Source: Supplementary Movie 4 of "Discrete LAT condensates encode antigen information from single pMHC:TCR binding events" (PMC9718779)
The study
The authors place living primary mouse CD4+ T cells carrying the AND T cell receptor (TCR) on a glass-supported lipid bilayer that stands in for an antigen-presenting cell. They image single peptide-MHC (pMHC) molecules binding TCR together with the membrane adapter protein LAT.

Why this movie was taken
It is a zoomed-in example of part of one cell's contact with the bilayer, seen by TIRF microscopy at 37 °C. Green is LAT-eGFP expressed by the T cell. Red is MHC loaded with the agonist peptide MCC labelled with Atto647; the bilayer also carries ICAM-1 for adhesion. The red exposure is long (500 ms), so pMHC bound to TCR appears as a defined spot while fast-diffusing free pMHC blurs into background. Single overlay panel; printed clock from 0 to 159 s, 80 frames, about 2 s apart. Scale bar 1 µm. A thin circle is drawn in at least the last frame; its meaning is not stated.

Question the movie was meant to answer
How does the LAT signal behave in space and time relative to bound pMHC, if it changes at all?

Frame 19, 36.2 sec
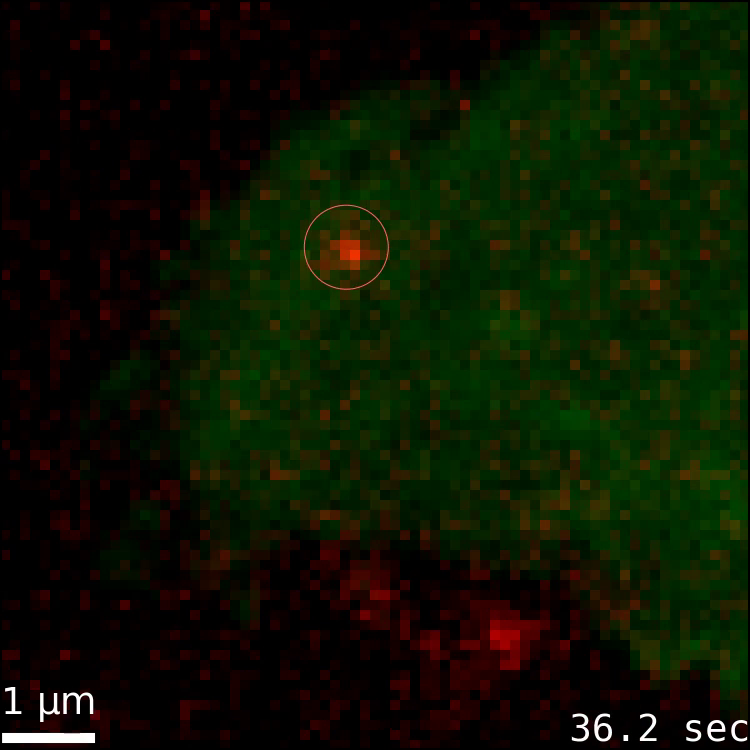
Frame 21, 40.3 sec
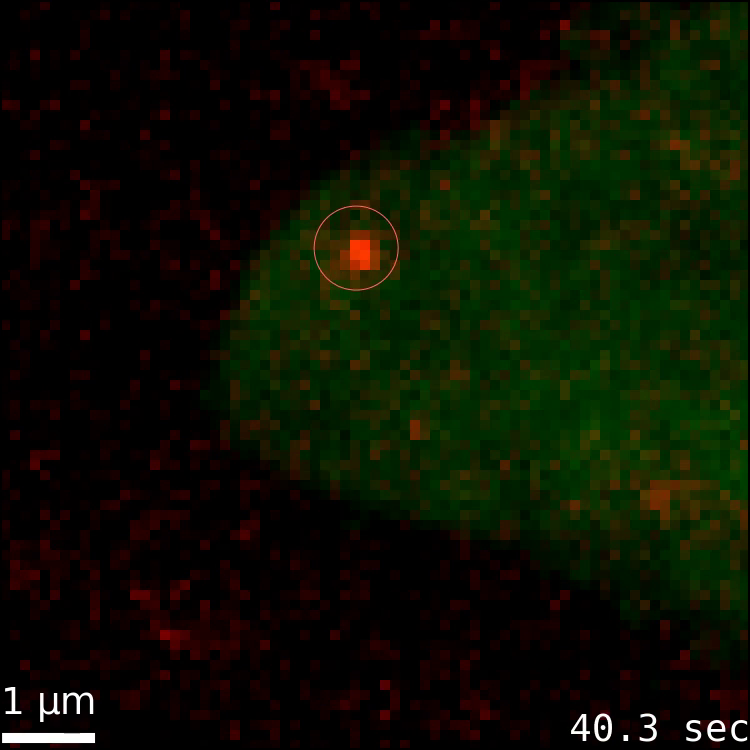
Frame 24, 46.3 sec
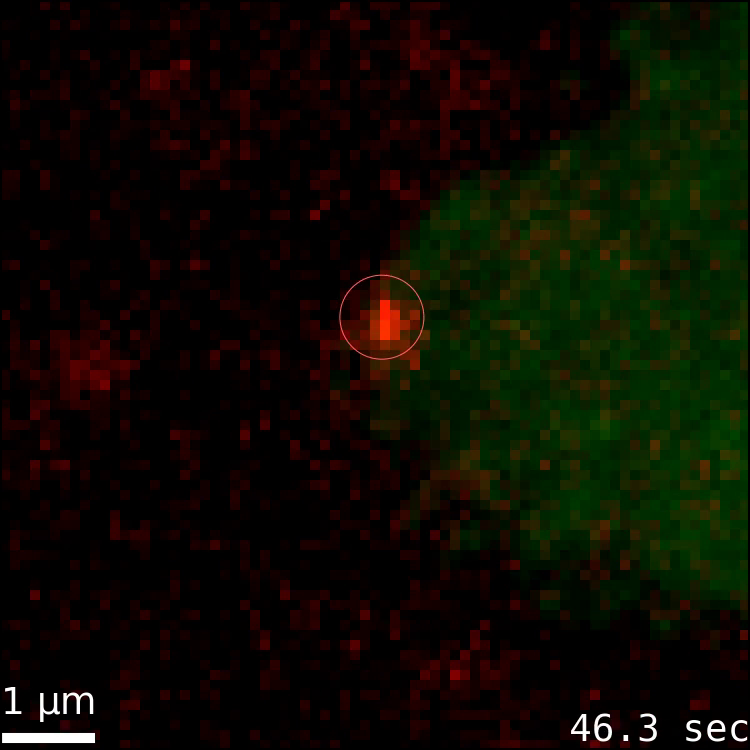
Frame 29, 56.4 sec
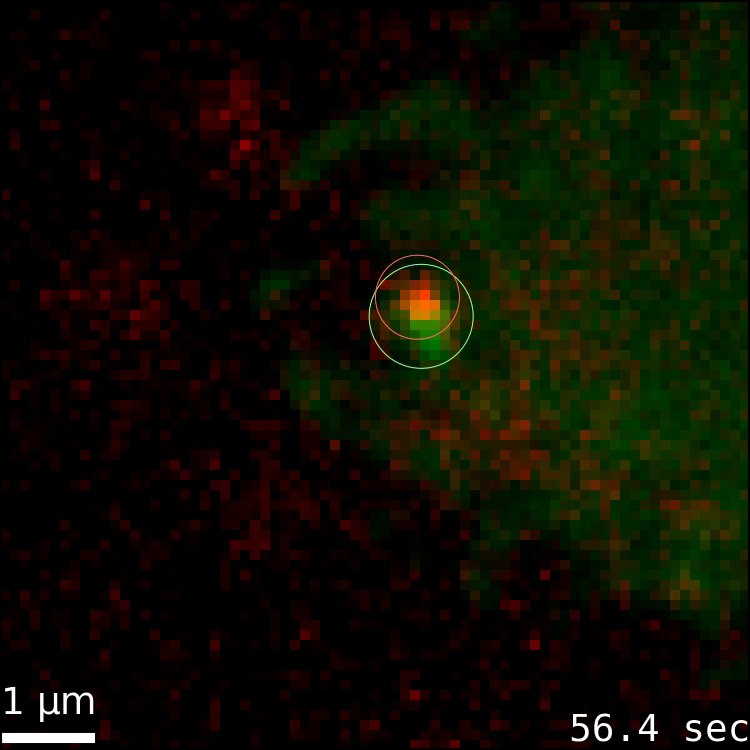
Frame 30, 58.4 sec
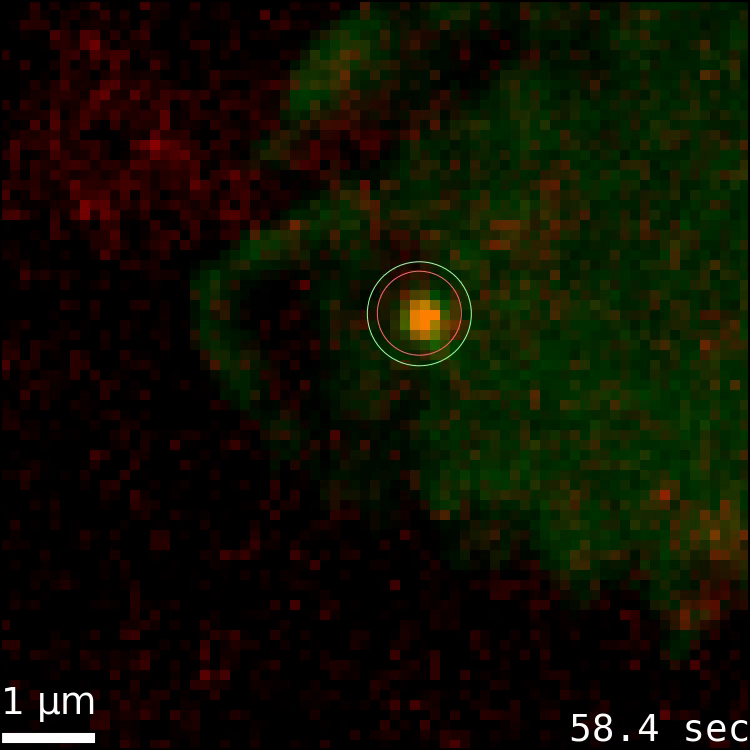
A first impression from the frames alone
LAT clustering begins within seconds of the cell edge catching and dragging the bound receptor. Frames: the pMHC stays bound for over 30 s with diffuse LAT. The retreating margin reaches it at about 44 s, and the complex jumps about 0.6 µm in 2 s at 46 s. LAT starts rising on it at about 48 s and is a bright cluster by 56 s. Established: TCR is reported to be mechanosensitive, and LAT condensation follows binding after a variable delay averaging tens of seconds. Inference: load on the bond, or the edge's actin and kinase environment, may have helped trigger nucleation. A purely stochastic delay fits one event equally well.

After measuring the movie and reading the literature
LAT clusters as cell edge sweeps bound receptor
In one event, a T-cell receptor holding its antigen was swept about 0.6 µm along with the retreating cell edge, and the signalling protein LAT clearly brightened on it about two seconds later; other receptors in the same cell give no sign that such jumps start the clustering.

What decides cause is missing: no force sensor, no actin or myosin inhibition, no second cell. The one causal prediction these data can test, that fast steps bring LAT onset forward, came out null.

The described sequence is real, in one event. A bound pMHC appears at 12 s and drifts inward about 0.1 µm per frame with no LAT excess through frame 20. As the lamella retracts, the margin closes from 1.1 to 0.1 µm by 44 s. The complex then moves 0.63 µm in one 2 s interval, the largest mid-track step, with a smeared red spot. In the next frame (48.3 s) peak LAT goes from 49 to 92; by 56 s it sits at the display ceiling, 10 SD above edge-matched positions. One measurement blurs the order: at 42.3 s, before contact and jump, LAT already exceeded all 197 matched positions for a single frame.

Does the sweep cause clustering? Movie 5 is the whole-cell view of the same event, not a repeat, but it supplies other receptors. My first step test wrongly left this event's jump outside the window. Corrected, 2 of 9 onsets followed a step above 0.35 µm within 10 s against 2.6 expected; for steps above 0.45 µm, 1 of 9 against 1.7, the one being this event. With nine onsets a moderate effect could be missed. Lateral drag is also physically weak: the ligand floats in a fluid bilayer, about 0.002 pN at this speed (inference), and PMC8096839 makes the same argument. A perpendicular pull at peeling membrane stays possible but unmeasured (PMC12354883).

Edge proximity is the only lead. Five of nine signal-defined onsets followed a stay within 0.5 µm of the margin, against 2.0 expected (p 0.03). It weakens to about 0.06 without this event and is not significant with the authors' onset markings. Several thresholds were tried in one cell. The paper's text mentions a slight peripheral preference, yet its plotted density falls at the extreme edge.

The simplest account is normal delayed condensation. An onset age near 36 s is later than the 23 s mean but inside the plotted spread. The paper uses this event as its showcase: Fig 1d puts it at the margin at 42 s, Fig 1e draws the step before the condensation arrow, and Fig 4a appears to show it again, the LAT strip turning dark just before onset. In the passages I read it does not comment on this. The observation is sound and already plotted; drag as trigger is not supported; an edge effect is untested beyond one cell.

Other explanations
1. Edge environment (thin lamella, actin, kinase) raises nucleation without drag. About 15%. For: 5 of 9 signal-defined onsets followed a stay <0.5 µm from the margin within 10 s, against 2.0 expected (permutation p 0.031 with the index onset at frame 65; 0.041 with its sustained onset). Against: without the index event 4 of 8, p about 0.06; at 0.35 and 0.7 µm p 0.08 and 0.06; with the authors' own onsets p 0.16, and 0.23-0.28 without the index event. Several thresholds tried, one cell, no correction. The paper's text states a slight peripheral preference, but its plotted density falls toward the edge. Untested mechanism.
2. Perpendicular pull as membrane peels off at the margin. About 5%. For: at frames 25-27 the spot has cell around only 40-46% of its ring; PMC12354883 finds about 20% of bound AND:IEk/MCC events under force on fluid bilayers while scanning. Against: no force readout here, and that paper finds such forces very rare once cells are activated. Margin-contact tracks 21 and 25 gave no LAT, but they lie at or off the cell edge and may not be bound.
3. Identity swap (unbinding and rebinding 0.6 µm away). About 3%. Against: intensity stays in the single-spot range and the spot is smeared in frame 24; 2 s sampling cannot exclude it.
4. Tangential drag load. About 1%. Against: bilayer fluidity; step test null.
5. Edge fold or TIRF geometry mistaken for LAT. About 1%. Against: a focal cluster lasting tens of seconds.

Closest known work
PMC9718779 (source, opened in part): the nearest. Same event, step and onset plotted; explained as delayed condensation timed from binding. Left as new: only the remark that margin contact and the jump immediately precede onset, in 1 event, cause untested.
PMC12354883 (passages opened): same AND TCR and IEk/MCC on fluid bilayers with force sensors; forces only perpendicular, about 20% of bound events while scanning, very rare once activated. In the passages read, no LAT timing.
PMC8096839 (passages opened): tangential drag on fluid bilayers negligible (<0.4 fN), forces below 2 pN; in the passages read, no LAT timing.
PMC3701909 (search abstract only): single pMHC:TCR tracking with ZAP70 in the same kind of system.
PMC6426652 (abstract only): antigen unbinding kinetics and actin retrograde flow.
PMC12426984 (abstract only): tension sensors at fluid junctions, a tool that could test this.

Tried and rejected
- Stage drift, red-to-green bleed, duplicated frames: checked, do not explain it.
- Movie 5 green shows faint compression ghosts at the red spot before onset, so onset was timed from Movie 4 block medians.
- Fast-step hazard test: null at 0.35 and 0.45 µm, 3- and 5-frame windows. The first version misclassified the index event; corrected in a check, still null. At 0.25 µm with the authors' onsets: 3 onsets in 85 exposed frames against 8 in 122.
- Edge-proximity test: nominal (p 0.03-0.04) with signal-defined onsets at 0.5 µm, not significant with the authors' onsets.
- Limits: circles detected automatically; tracks 12 and 17 left out of the tests (inherited LAT or LAT present at first frame); tracks 21 and 25 may not be bound (removing them does not change the step result); track 14 may borrow a neighbour's LAT.
- Movie 5 as an independent repeat: rejected, same cell. Movies 1-3 and 6-8 not opened; by description only Movie 8 also pairs labelled pMHC with LAT, and it uses LAT(G135D), which shortens the delay.

